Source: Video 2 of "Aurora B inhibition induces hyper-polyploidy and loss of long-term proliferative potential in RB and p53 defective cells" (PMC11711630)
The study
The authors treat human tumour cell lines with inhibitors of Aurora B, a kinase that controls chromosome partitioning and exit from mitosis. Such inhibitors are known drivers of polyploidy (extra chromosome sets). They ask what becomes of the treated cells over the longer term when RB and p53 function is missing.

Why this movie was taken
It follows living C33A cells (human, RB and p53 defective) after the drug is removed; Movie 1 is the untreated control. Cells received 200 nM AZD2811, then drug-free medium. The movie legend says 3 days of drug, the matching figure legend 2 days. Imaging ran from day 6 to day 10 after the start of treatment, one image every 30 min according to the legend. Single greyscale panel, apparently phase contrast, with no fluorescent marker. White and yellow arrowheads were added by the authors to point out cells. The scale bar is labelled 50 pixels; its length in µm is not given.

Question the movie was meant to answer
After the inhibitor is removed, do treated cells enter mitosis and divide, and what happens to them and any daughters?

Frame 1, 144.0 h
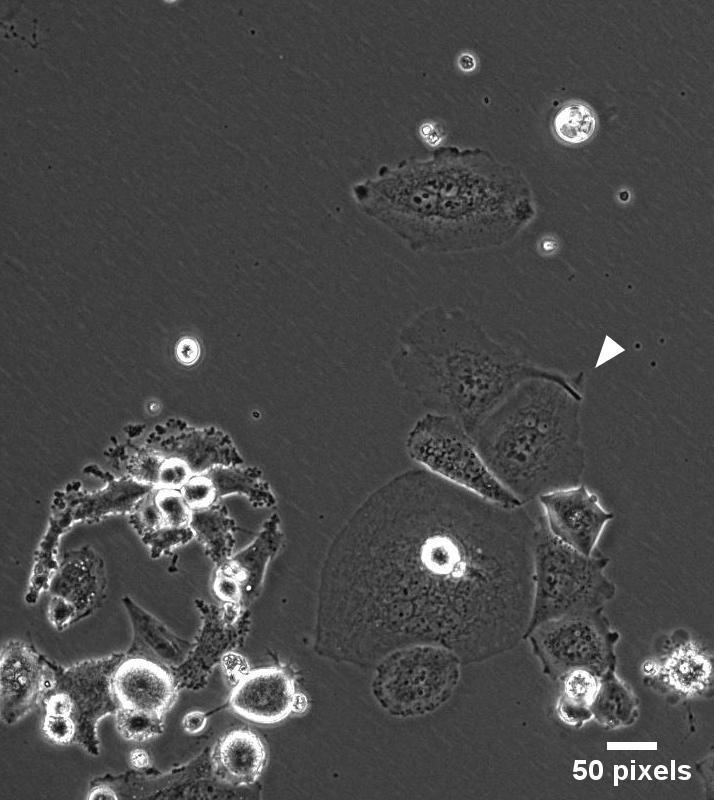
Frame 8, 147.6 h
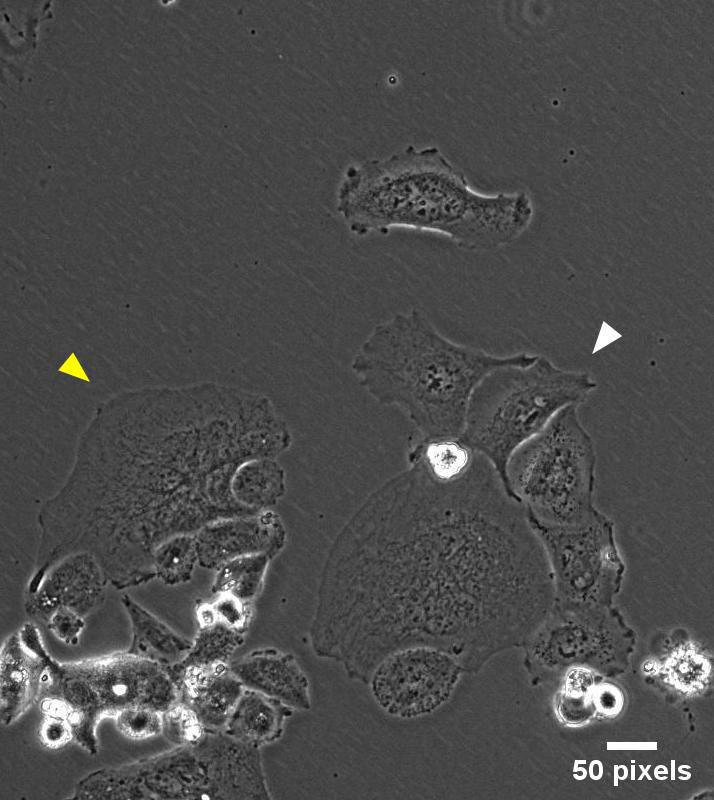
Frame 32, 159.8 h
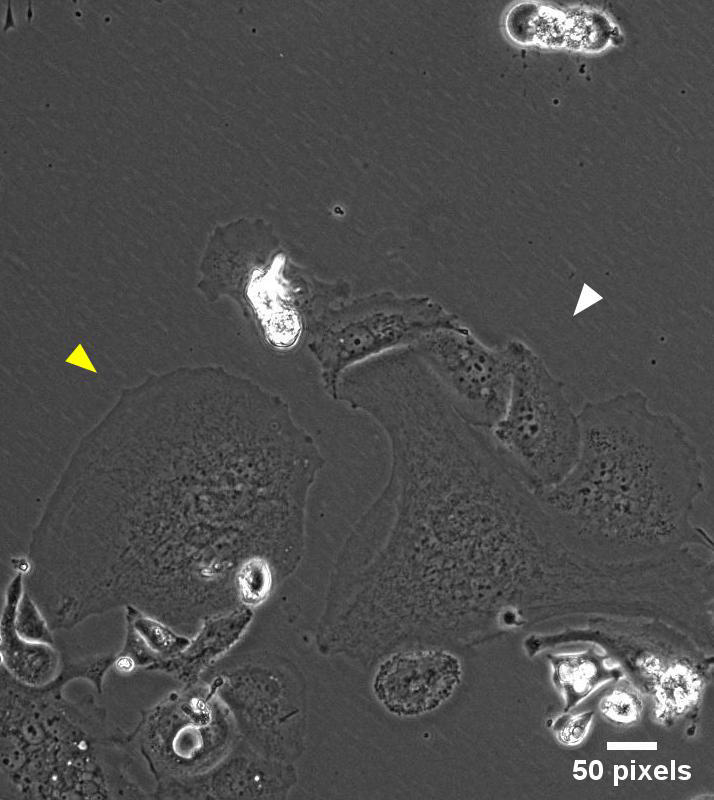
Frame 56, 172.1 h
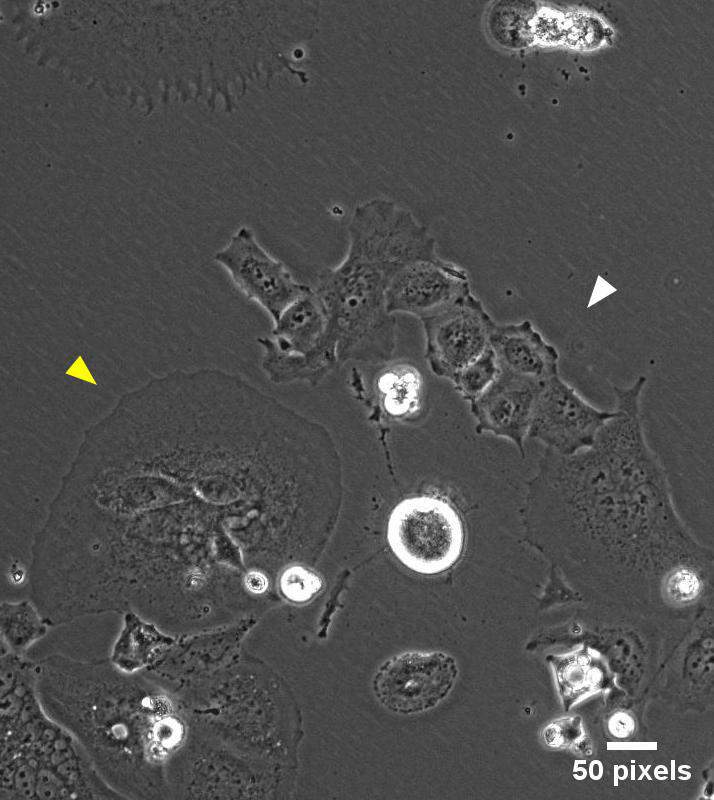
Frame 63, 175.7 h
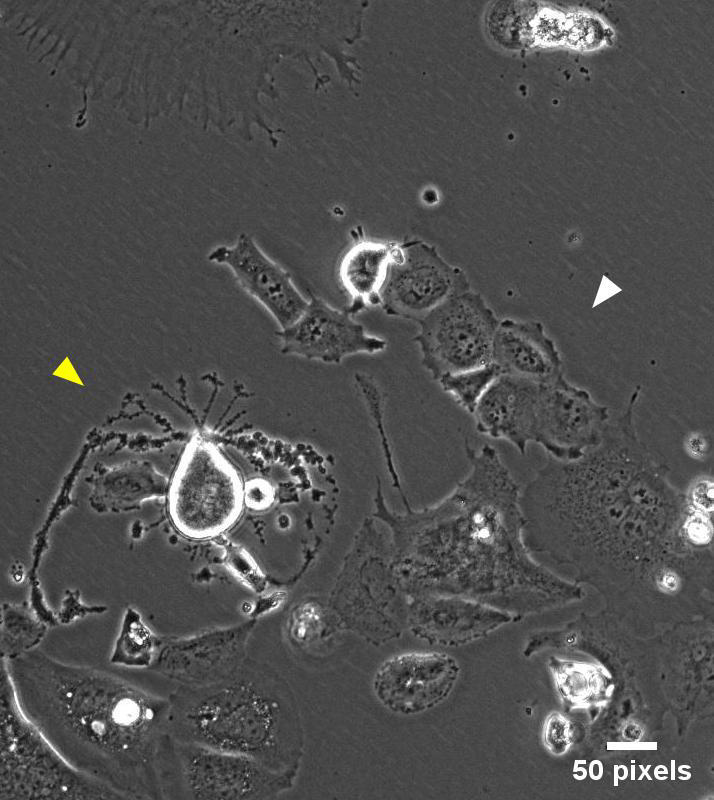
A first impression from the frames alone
An isolated oval cell stays fixed and undivided for about 70 h, then rounds up as giants close around it. Seen: the granular oval cell holds almost the same place and outline from 144.0 to about 209 h while nearby cells migrate and the row completes three rounds of division. From 193 h the giants' margins frame a shrinking gap around it. It narrows with bright edges from 212.4 h, is a phase-bright spindle at 218.0 h, and a small sphere sits at its place from 218.6 to 227.2 h, then is absent at 228.8 h. No daughters are evident there in the sheets. The giant below retracts and throws arms in its direction at 215 to 215.5 h. Inference: it may be a non-cycling cell squeezed off the substrate by giants, similar to extrusion of crowded cells in epithelia. A failed, very long mitosis or ordinary death are alternatives. The notes do not follow this cell.

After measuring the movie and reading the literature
A stationary cell slowly shrinks, rounds and detaches
One small undivided cell stayed in place for about 72 hours while its footprint shrank by almost half, then balled up for about 10 hours and disappeared; giant neighbours touched it and its shrinkage sped up near the end, but it was never enclosed, and whether they pushed it off cannot be told from one cell.

What cannot be tested comes first: the movie has no death, DNA, cell-cycle or force marker, and there is one such cell. Its cause of loss is therefore inferred.

The events are real. A small granular C33A cell stays within 4 px of its place from 144 to 216.5 h, shows no division, becomes a blebbed spindle, then a sphere for about 9.7 h, and is gone. Intermediates show that the sphere is the same cell. Its granules rearrange while bare dish does not, so it is not a fixed remnant.

Two parts of the first description were wrong. The footprint was not constant: it fell 45%, from about 4380 to 2410 px2. And the cell was not isolated and then enclosed. The upper giant touched it at the start, withdrew and returned near 200 h; the lower-left giant arrived at 207-209 h. Open dish remained on the lower right in every frame tested.

Did the giants drive it off? I split the shrinkage rate by contact. In favour: -9 px2/h with none touching, -55 as the upper giant returned, -78 with both touching, and an acceleration at 210 h, 1-2 h after the second contact. Against: -72 while the upper giant was rounding and away, only -8 in 111-123 with it touching, and final collapse about an hour after the lower-left giant had let go. With one cell and epochs set by eye, this does not decide the question. It made me raise the contact reading to about 20%.

Movie 3 gives one cell that retracts, rounds and vanishes with nothing touching it in the frames viewed from 94 to 172. So contact is not always needed for this kind of loss. But that cell was motile earlier, had neighbours at 50-64 and 88, and was a bright ring only at frame 172, so it is a partial match. The full sequence repeats in 0 of 2 other movies. One control cell was granular and still for about 21 h and then spread normally, so stillness alone does not mean damage.

I favour gradual loss of attachment, about 50%, with death probable but unseen. A prolonged mitosis ending in loss, about 23%, fits the 9.7 h sphere and the 10 h maximum in Fig. 3F.

Fig. 3C contains this cell unmarked; the passages, figures and legends read do not discuss it. Rounding after adhesion loss in interphase is known. What is left is one timed example of an ordinary fate.

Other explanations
1. Very long mitosis ending in death or detachment, about 23%. For: smooth sphere for about 9.7 h; the longest treated point in Fig. 3F is about 10 h; Fig. 2C timelines include mitoses of many hours and apoptosis. Sphere 34 px, slightly below four readings from three rounded colony cells (38-47 px; two readings are one cell). Against: days of prior retraction; blebbed spindle stage; no plate seen. No DNA label.
2. Contact with or squeezing by the giants, about 20% (raised from 10% after). For: acceleration at 210 h soon after the second contact; -55 as the upper giant arrived; the margins close over the site afterwards. Against: -72 while the upper giant was rounding/away; -8 in 111-123 with it touching; never enclosed; collapse followed release. Two contact coincidences in one cell.
3. Tug from retraction fibres of a giant entering mitosis, about 5%. For: fibres reach the cell at 141, collapse by 144; the rapid loss at 54-61 also overlaps a giant's rounding. Against: centre does not shift; no fibres seen attached at 54-61.
4. Other, about 2%. Drifting impostor excluded by continuity.

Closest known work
Nearest: PMC10165398 (opened by keyword): interphase HeLa cells lose area and round after partial adhesion loss, leaving retraction fibres, much like mitotic rounding. Same: area loss then rounding. Differs: enzyme-induced, about 15 min. Left as new: only the time course of one cell, about 72 h of shrinkage and a 10 h sphere after Aurora B inhibition.
PMC12571905 (opened by keyword): crowded live MDCK cells brighten and shrink for about 6.5 min before extrusion. Differs: dense sheet, minutes; here a free edge and days.
PMC5711930 (opened by keyword): Aurora B inhibition with tubulin drugs gives slippage, giant cells, senescence, and discusses death in mitosis or interphase. Differs: drug combination, no such tracked cell in the passages read.
PMC11711630 (source, opened): same cultures, death and loss reported; this cell not described in the parts read.
Abstract only: PMC8334289, PMC12832742, PMC5505699.

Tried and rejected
Texture segmentation of the oval merged with giants and halo; replaced by a radial edge fit. Movie 3 cell areas failed or were halo-dominated three times, so that comparison is visual. The 141-143 slope in a check has 3 points and a meaningless interval; not used. The last line of a check ended in an indexing error after the slopes were printed. The detached sphere was not identified with certainty after frame 166. Withdrawn from my first version: that renewed contact with the upper giant gave no acceleration (its arrival at 104-110 did, -55), that the Movie 3 cell was uncrowded throughout, and the firm 'not supported'. Top search hits showed no matching report of giants displacing neighbours.

